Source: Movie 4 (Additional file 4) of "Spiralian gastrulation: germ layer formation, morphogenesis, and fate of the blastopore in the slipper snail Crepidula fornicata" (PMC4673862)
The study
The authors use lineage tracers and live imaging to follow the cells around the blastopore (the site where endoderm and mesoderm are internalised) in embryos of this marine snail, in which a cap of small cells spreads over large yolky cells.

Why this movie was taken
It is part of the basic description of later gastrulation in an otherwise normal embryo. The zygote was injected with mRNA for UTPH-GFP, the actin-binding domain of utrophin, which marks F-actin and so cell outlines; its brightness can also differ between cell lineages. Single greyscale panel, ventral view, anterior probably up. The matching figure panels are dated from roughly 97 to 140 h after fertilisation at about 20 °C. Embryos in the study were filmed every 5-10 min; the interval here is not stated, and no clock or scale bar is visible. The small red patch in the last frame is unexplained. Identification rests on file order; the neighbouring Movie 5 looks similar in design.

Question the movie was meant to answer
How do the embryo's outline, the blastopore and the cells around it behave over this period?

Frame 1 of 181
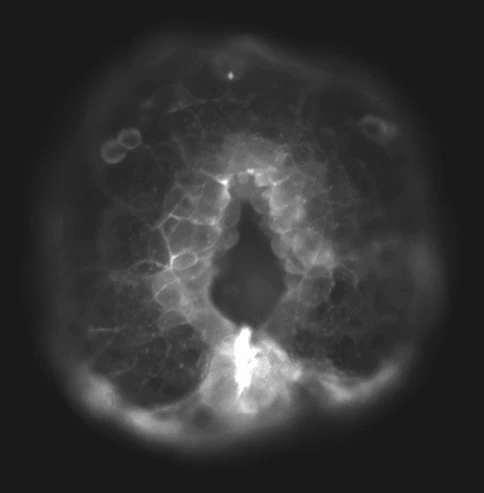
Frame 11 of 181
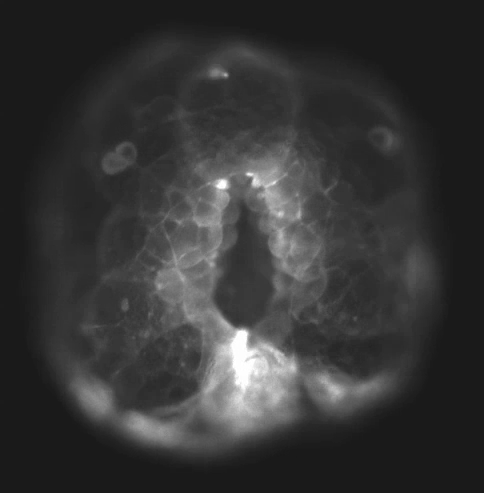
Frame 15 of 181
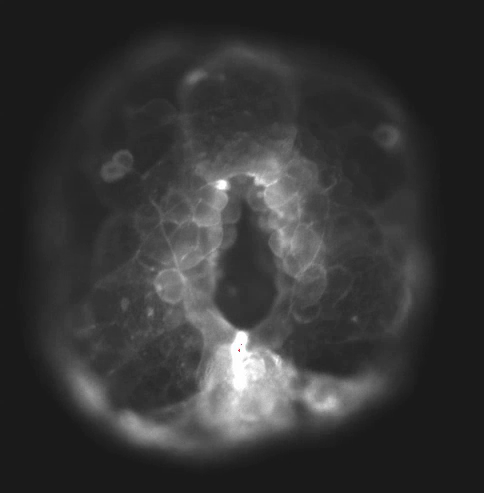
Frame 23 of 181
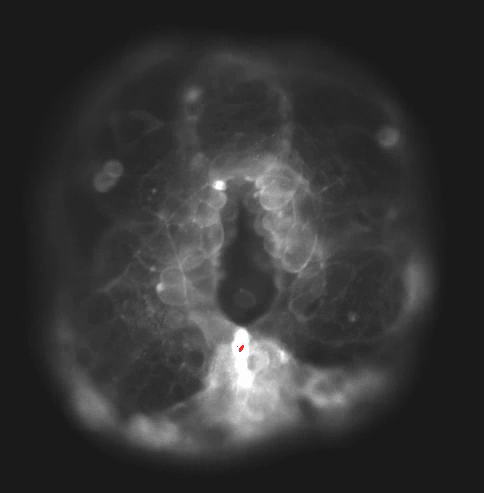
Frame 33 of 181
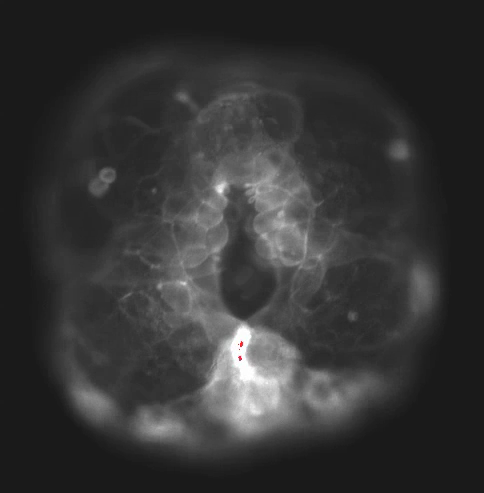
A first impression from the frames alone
The posterior streak shortens into a compact spot, and its front stops following the closing lip. Seen: a narrow midline streak touches the rear corner of the opening at frame 1. It moves, lengthens and broadens between about frames 54 and 88, then shortens to an oval by about frame 109-119. It stays compact and slightly tilted to the end, while the lip advances and leaves a growing pale gap. Inference: this looks like a separate morphogenetic unit. It could be a labelled posterior lineage condensing, or a constricting or invaginating patch such as a hindgut or terminal ectoderm precursor, rather than the seam left by lip fusion. The strong labelling may be lineage-dependent, so brightness alone does not show high actin.

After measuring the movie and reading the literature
Bright hindgut precursors stay behind the closing mouth
In one slipper-snail embryo, the blastopore lip moves forward away from a very bright streak that is probably the already mapped group of hindgut-forming cells, while the streak's apparent shrinking into a spot depends strongly on the brightness cut-off used.

What cannot be settled here comes first: this embryo carried no lineage tracer, the images have no depth, and the streak is saturated. Its identity and the causes of its changes are therefore inferred.

The brightest object in the movie lies on the midline just behind the closing blastopore. The first reader saw it shorten to a spot and be left behind by the lip. The second part holds, in the one movie measured. Lip and streak are 8 pixels apart at frame 1, 28 at frame 91 and 80 at frame 181. About 70% of this is the lip moving forward. The rest is the streak's front moving back, about 16 pixels between frames 109 and 136, so the streak does not simply stand still. Its distance from the rear of the embryo dips from 132 to 118 pixels and ends at 126, close to the 124 at the start.

The shortening is less secure. The brightest core falls from about 60 pixels to 35-40, but the size of the fall shrinks as the cut-off is lowered: 17-26% at middle levels and about 11% at the lowest, from frame 88 to 181. A tail stays visible and rejoins the spot at frames 157-165, so it does not stay compact. Movie 5, probably the same embryo, shows a compact head with a tail. Real rounding and a tail sinking out of view are about equally likely.

What is the streak? The source paper says UTPH-GFP is brightest in the 4d clone. Its figures show 4d label on the midline behind the blastopore and a bright hindgut later. The 2012 fate map says 4d daughters elongate along the ventral midline as a coherent mass, end just behind the future mouth and make hindgut. The reader's 'labelled posterior lineage' and 'hindgut precursor' are thus supported; 'terminal ectoderm' and 'invaginating patch' are not. Zippering lip cells form a column that stays joined to the lip, and 2d cells form two arms; neither matches the streak.

The bright patch is in 4 of 4 other UTPH movies opened. A gap is visible, unmeasured, in two, of which only Movie 8 is clearly another embryo. The shape change has no independent repeat.

The separation can be seen in Fig. 2h. What remains new is a measurement in one embryo and a possible brief condensation of hindgut precursors, which I rate as unlikely.

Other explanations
1. Seam of zippered lip cells (3c2/3d2). For: zippering occurs at this place (Movie 9; Fig. 12). Against: those cells form a column that stays joined to the lip and lengthens; UTPH is said to be brightest in 4d. Such ectoderm fits the pale tissue in the gap (inference). 0.08.
2. 2d ectoderm, the later anus. For: 2d is displaced behind the blastopore. Against: it forms two arms split at the midline (Fig. 6l-s), and 2d label is distinct from the bright hindgut in Fig. 13. 0.04.
3. Surface patch constricting or invaginating. For: becomes smaller and rounder. Against: 4d is covered by epiboly, the anus opens only at 12 days, no inpocketing seen. Depth was not testable. 0.03.
4. Display, saturation or focus as main cause of the shortening. For: fall of only about 11% at >150; tail rejoins at f157-165; head plus tail in Movie 5. Against: 17-26% fall at >180 and >200, front retreat at all of >200, >230 and >248, compact core in Movie 5, little change in regional sharpness (11-16). 0.5.
5. Whole-embryo drift or tilt. Explains the movement at about f40-65, when the front and posterior outline shift together, but not the later gap.

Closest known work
PMC3724503 (opened), nearest: 4d fate map, Crepidula. Same: 4d endoderm near the vegetal midline and blastopore; 1mL/R elongate along the ventral midline as a coherent mass, end just posterior to the stomodeum, make hindgut. Left as new: only the measured gap over time in one embryo, and an uncertain transient rounding.
PMC4673862 (opened): source; supplies 4d brightness, zippering and hindgut position.
PMC5603038 (not opened, search result only): first-quartet fates, an anterior region.

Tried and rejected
The first segmentation cut the streak at y=340; redone in a check. The fall at >200 near f40 is confounded by a merged bright cell mass on the image right and is not used. The lip reading near f136 is ignored. Regional sharpness changes little, so a general focus loss does not explain the shape; local sinking of the tail could not be tested. Movie 5 frame 1 matches Movie 4 best at f165, scale 1.02, but correlation is only 0.42; same embryo rests mainly on bright dots and outline. Tests needed and not possible from these files: 4d, 3c/3d and 2d tracing in this embryo, 3D depth, unsaturated intensity. Not run within the call budget: gap measurement in Movies 5 and 8, Movie 2. Corrected from my first draft: I had said the core stays rounder at >230 for about 60 frames; it does so for about 25-30 frames, then lengthens again. I also lowered the display explanation from 0.6 to 0.5.

